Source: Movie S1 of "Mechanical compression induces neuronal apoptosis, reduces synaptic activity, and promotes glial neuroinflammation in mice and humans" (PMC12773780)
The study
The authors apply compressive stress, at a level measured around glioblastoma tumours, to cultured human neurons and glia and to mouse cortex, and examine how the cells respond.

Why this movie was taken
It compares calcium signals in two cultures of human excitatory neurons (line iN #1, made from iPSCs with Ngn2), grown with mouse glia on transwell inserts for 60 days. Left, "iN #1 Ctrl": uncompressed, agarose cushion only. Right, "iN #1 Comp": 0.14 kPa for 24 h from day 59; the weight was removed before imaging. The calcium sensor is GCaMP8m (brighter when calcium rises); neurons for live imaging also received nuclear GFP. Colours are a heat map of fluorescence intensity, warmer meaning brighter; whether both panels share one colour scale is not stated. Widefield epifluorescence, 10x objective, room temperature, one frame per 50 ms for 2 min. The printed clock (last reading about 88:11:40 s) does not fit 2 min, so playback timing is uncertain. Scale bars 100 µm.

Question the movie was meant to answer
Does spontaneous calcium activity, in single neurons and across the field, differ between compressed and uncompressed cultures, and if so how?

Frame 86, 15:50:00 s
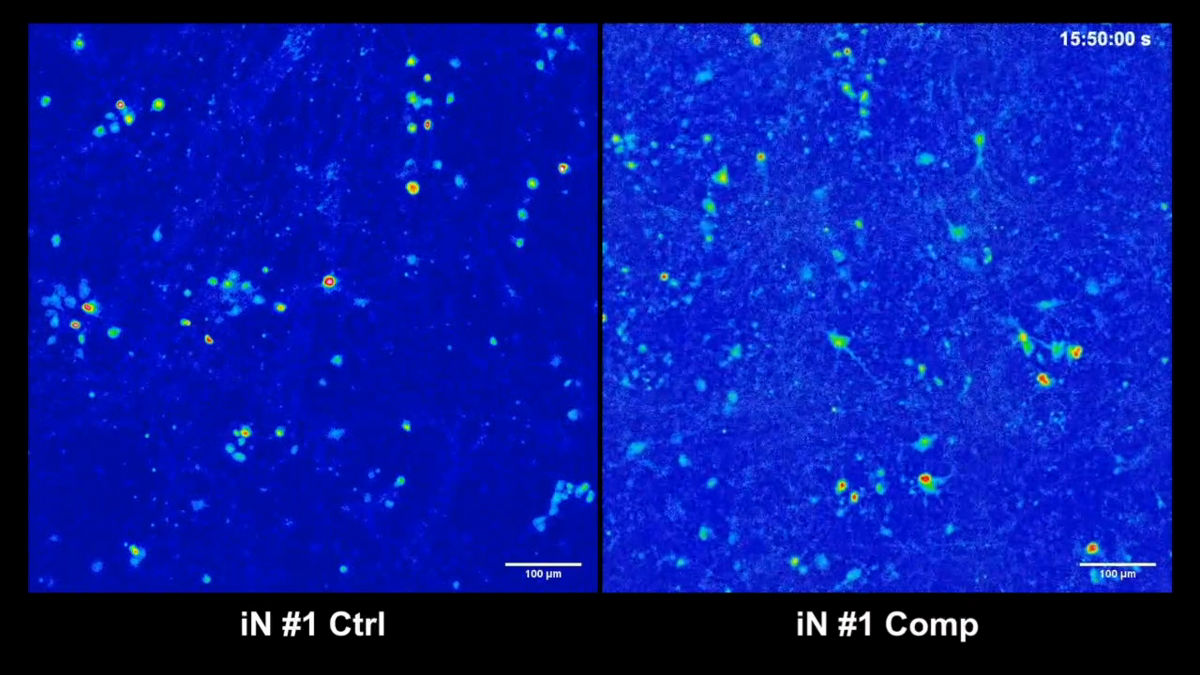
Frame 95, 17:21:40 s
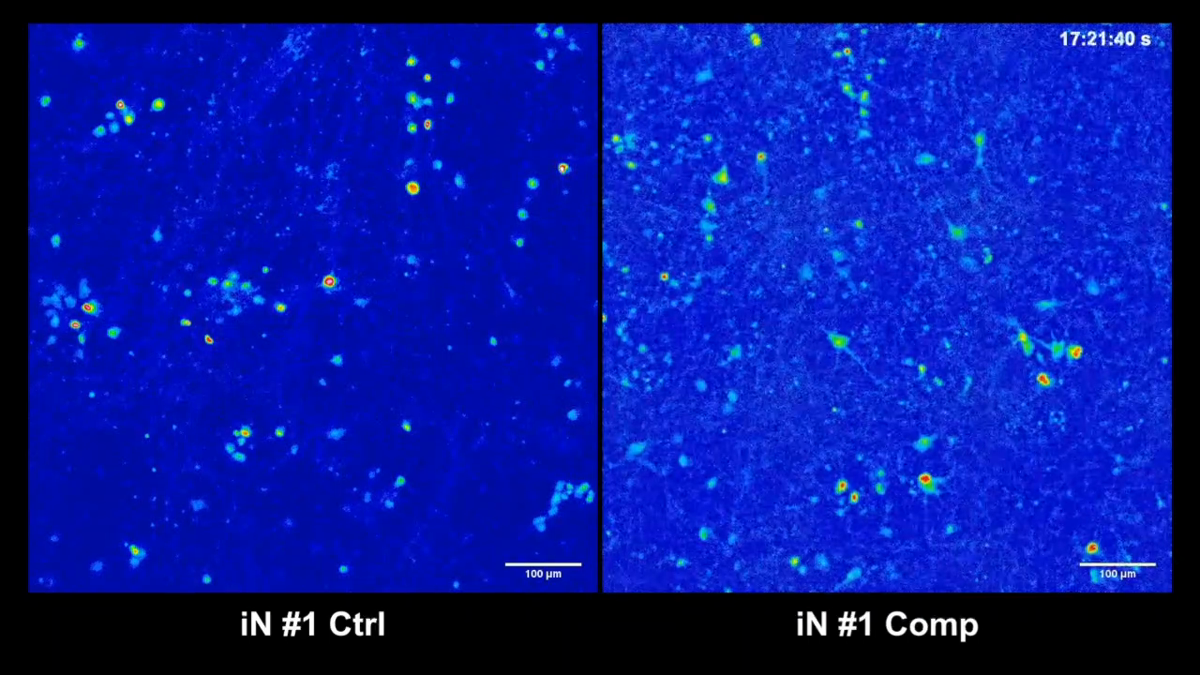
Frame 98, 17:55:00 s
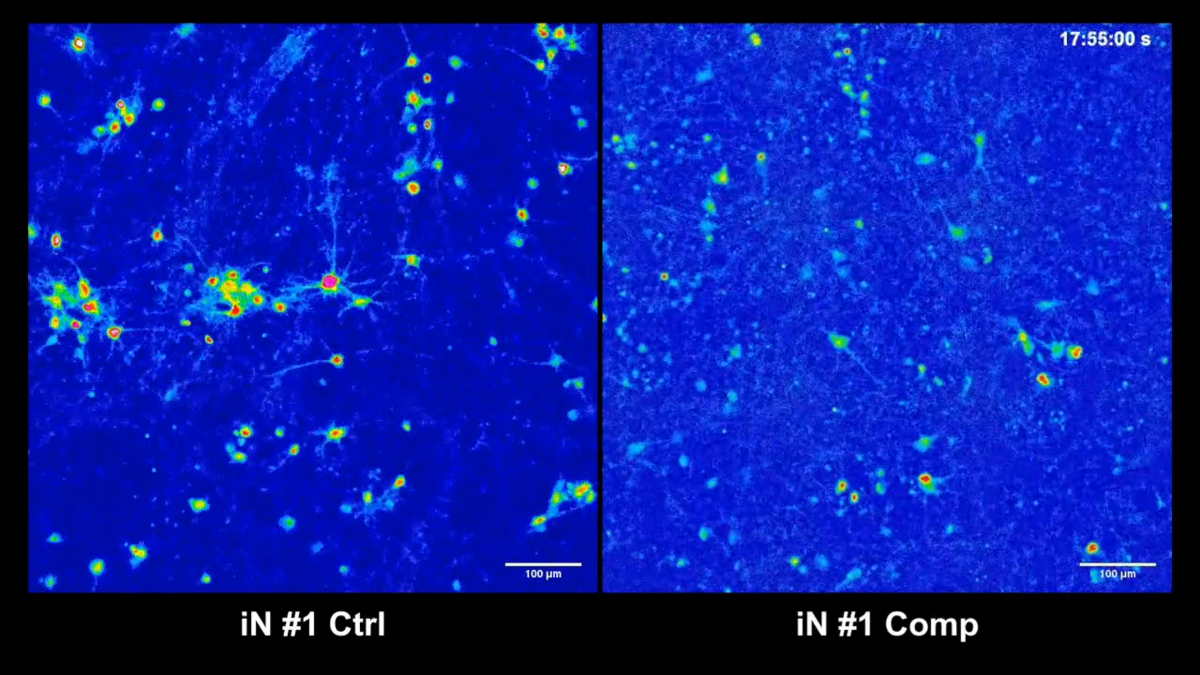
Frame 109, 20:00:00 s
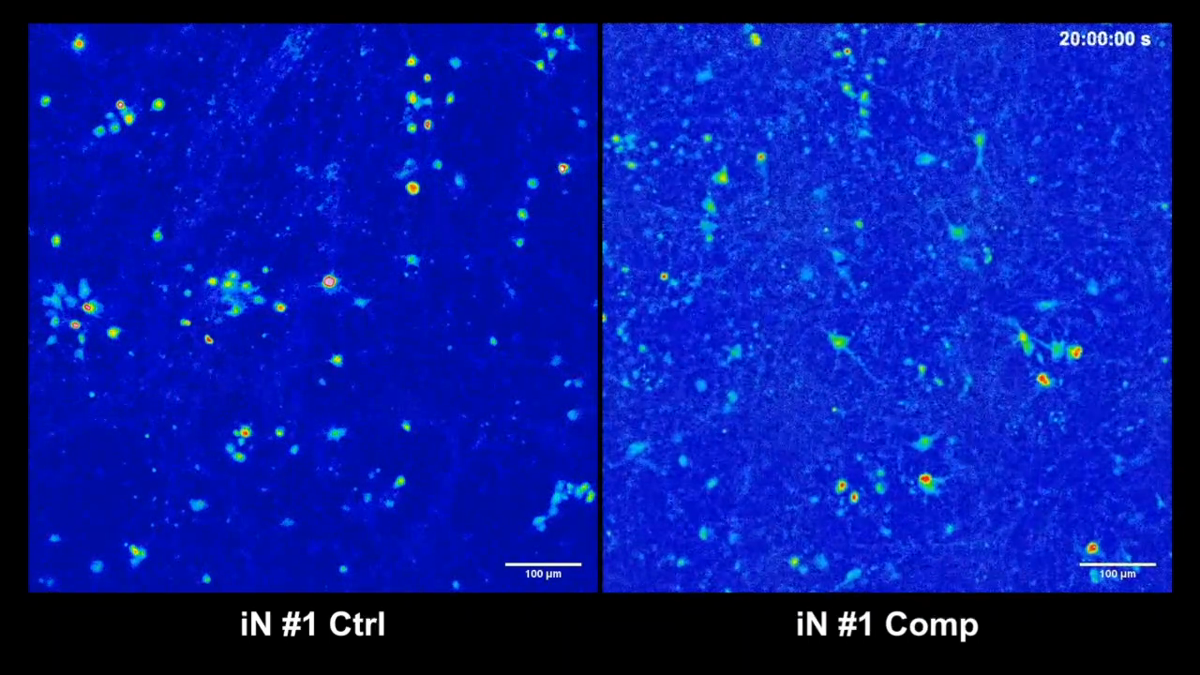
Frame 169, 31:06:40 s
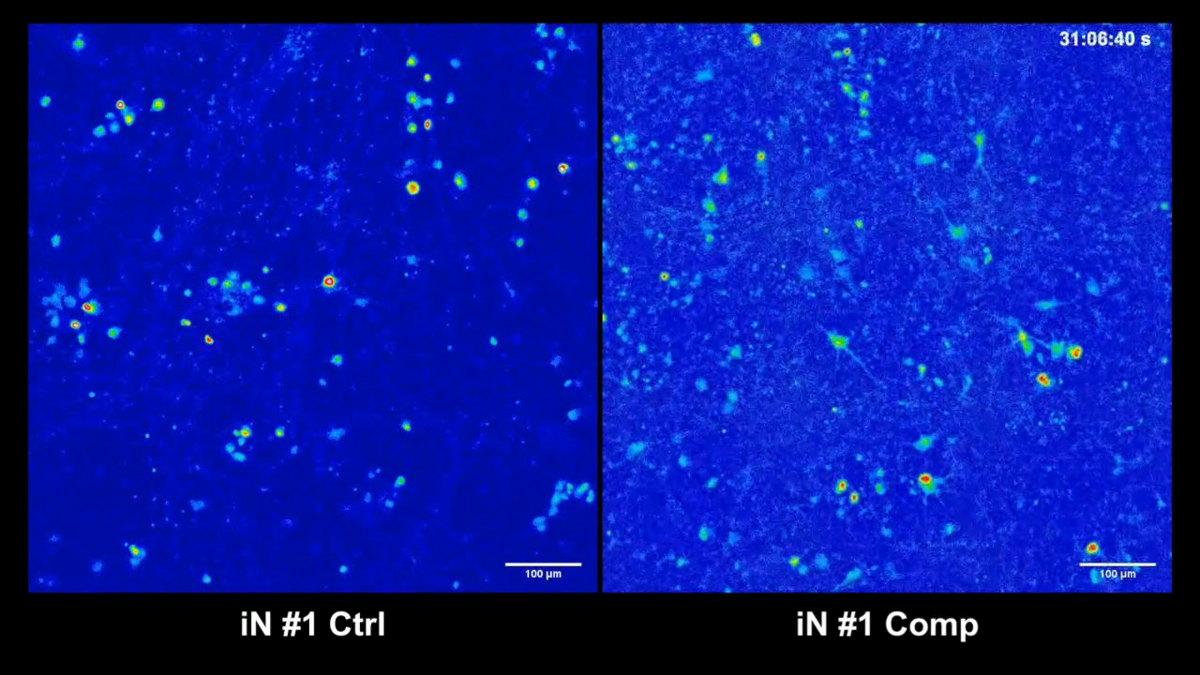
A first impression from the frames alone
The small two-site event may be an aborted burst using the later burst's own cells. Seen: around frame 55 the soma above the central neuron and an upper-right neuron brighten together while neighbours stay level. Around frame 123 the first cell fires again without that partner. At frame 423 both sites are bright in the field-wide burst, and the upper-right neurons are among the early cells reported in the notes. Inference: these cells could be a surviving starter circuit that tries to ignite the network and usually fails. Failed ignition differs from an absence of starter activity and would place the defect in recurrent amplification. Chance coincidence remains possible with so few events.

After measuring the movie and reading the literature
Few compressed neurons fire between network bursts
In the one compressed culture shown, one neuron fires twice between bursts, once together with a second neuron about 0.2 mm away, and nothing measured shows that these two cells start, or try to start, the single field-wide burst that comes about 300 movie frames later.

What cannot be tested comes first. The movie has one compressed burst, one distinct image during its rise, and no manipulation of any cell. Whether these neurons start bursts is therefore open in principle; I can only ask whether the pixels favour it.

The event itself is real. In the compressed culture a neuron above the centre (A) brightens at frames 51 and 55, and a neuron about 0.2 mm away (U) steps up in the same frames. A fires again at 120-123 while U stays flat: 1 co-firing in 2. Both signals are soma-shaped and far above noise. A dim signal beside A follows it both times, and two weak signals join at 55. Elsewhere there are possible slow or small rises, so the field was not strictly silent.

Is the pairing more than chance? Frame-level shuffling gives p=0.002-0.012. But every fifth frame is near-duplicated and 7 of 7 main onsets share one frame phase. As one coincidence in 5-frame slots, corrected for three pairs, p=0.073. Shared input is plausible, not established.

Do A and U lead the burst? At the first burst image 27 of 38 sites are already on, from upper left to lower right, so being early is common. By fraction of own peak A ranks 17th and U 12th of 38 (p=0.28). By absolute rise they rank 9th and 8th (p=0.09), which leans the other way without being convincing. Neither is raised in frames 410-420, and about 300 frames separate A's last solo firing from the burst. An early role is not excluded, only unsupported.

The control half offers one comparable cell. It fires without a burst near 64-65 and 156, and one frame before 1 of 5 later bursts, at 446, but is flat at three others. So isolated firing is not confined to the compressed field; one cell says nothing about rates.

The source paper reports fewer single-neuron events and a weaker effect on synchronous ones, and Fig. 2F plots small isolated transients in a compressed recording. It does not discuss initiation. That bursts grow from local communities amplifying sparse spikes is published (PMC5549760), as is survival of burst-predicting units after injury (PMC4673430). What is left as new is one co-firing pair in one culture.

I conclude, at about 70%, ordinary sparse firing with one small co-activation. The failed-starter reading is an inference I put at 6-8%.

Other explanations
1. Starter circuit whose ignition usually fails (first reader), about 8%. For: co-activation; both cells are among the 27 of 38 on at 421; absolute-rise ranks 9 and 8. Against: not raised before the burst; fraction ranks 17 and 12; A fires without U in 1 of 2 events; about 300 frames separate A's last solo firing from the burst. Needed tests that cannot be run: onset ranking over several bursts, stimulation or silencing.

2. A and U share input or a weak link, with no burst-starting role: compatible with the best reading, and its likelier detail (roughly even against chance). For: steps matched at 51 and 55. Against: one event; U absent at 120; corrected p=0.073.

3. Independent firing that coincided by chance, about 30%; also compatible with the best reading. For: corrected p=0.073 and timing quantised to about 5 frames. Against: uncorrected frame-level p=0.002-0.012.

4. Imaging artefact, under 5% for A and U: soma-shaped with short processes, flat background. The dim signal beside A could be A's process or halo, but did not follow A's rise at 55.

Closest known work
PMC5549760 (opened, passages) is nearest to the proposed mechanism: rat hippocampal network bursts start in local communities that amplify asynchronous spiking; in its model, reduced AMPA conductance leaves sparse firing. Differs: 4096 electrodes, 15 cultures, many bursts, no compression.

PMC4673430 (opened, passages) is nearest for injury: burst-predicting channels keep baseline activity after a glutamate insult. Differs: insult, electrodes, scored over many bursts.

PMC12773780 (source, opened): isolated events drawn as grey traces; which cells co-fire or lead is not analysed.

PMC6739638 (opened, passages): human organoid-derived cultures show individual, small-group and synchronised calcium events; same kind of mixture, no compression.

PMC3704913 (opened, meeting abstract): bursts nucleate locally at specific sites in calcium imaging.

PMC3704672 (search listing only, not opened): burst-leader neurons.

Left as new: only that one pair in one compressed culture co-fired once outside a burst; a descriptive detail.

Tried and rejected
- Onset order within the burst: one distinct image before the peak (421, repeated as 422), so only size of rise could be ranked. Two rankings disagree in strength (fraction p=0.28, absolute p=0.09), and both depend on display scale and saturation.
- Low-threshold blob count: dominated by codec noise.
- Strict ROI detector missed U's first step (dip at 53-54); the soma step rule recovered it.
- My first draft said the strict screen's events were the only ones; the looser screen and a check make that too strong, so it was withdrawn.
- Control leader consistency: rank correlations 0.59-0.88 over 5 bursts show the fraction measure is repeatable, but it is confounded with each cell's gain, so no leaders are claimed. That analysis does show repeatable early ordering can exist in these cultures, which is mildly in favour of rival 1.
- Seconds: the clock is inconsistent, so times stay in frames.

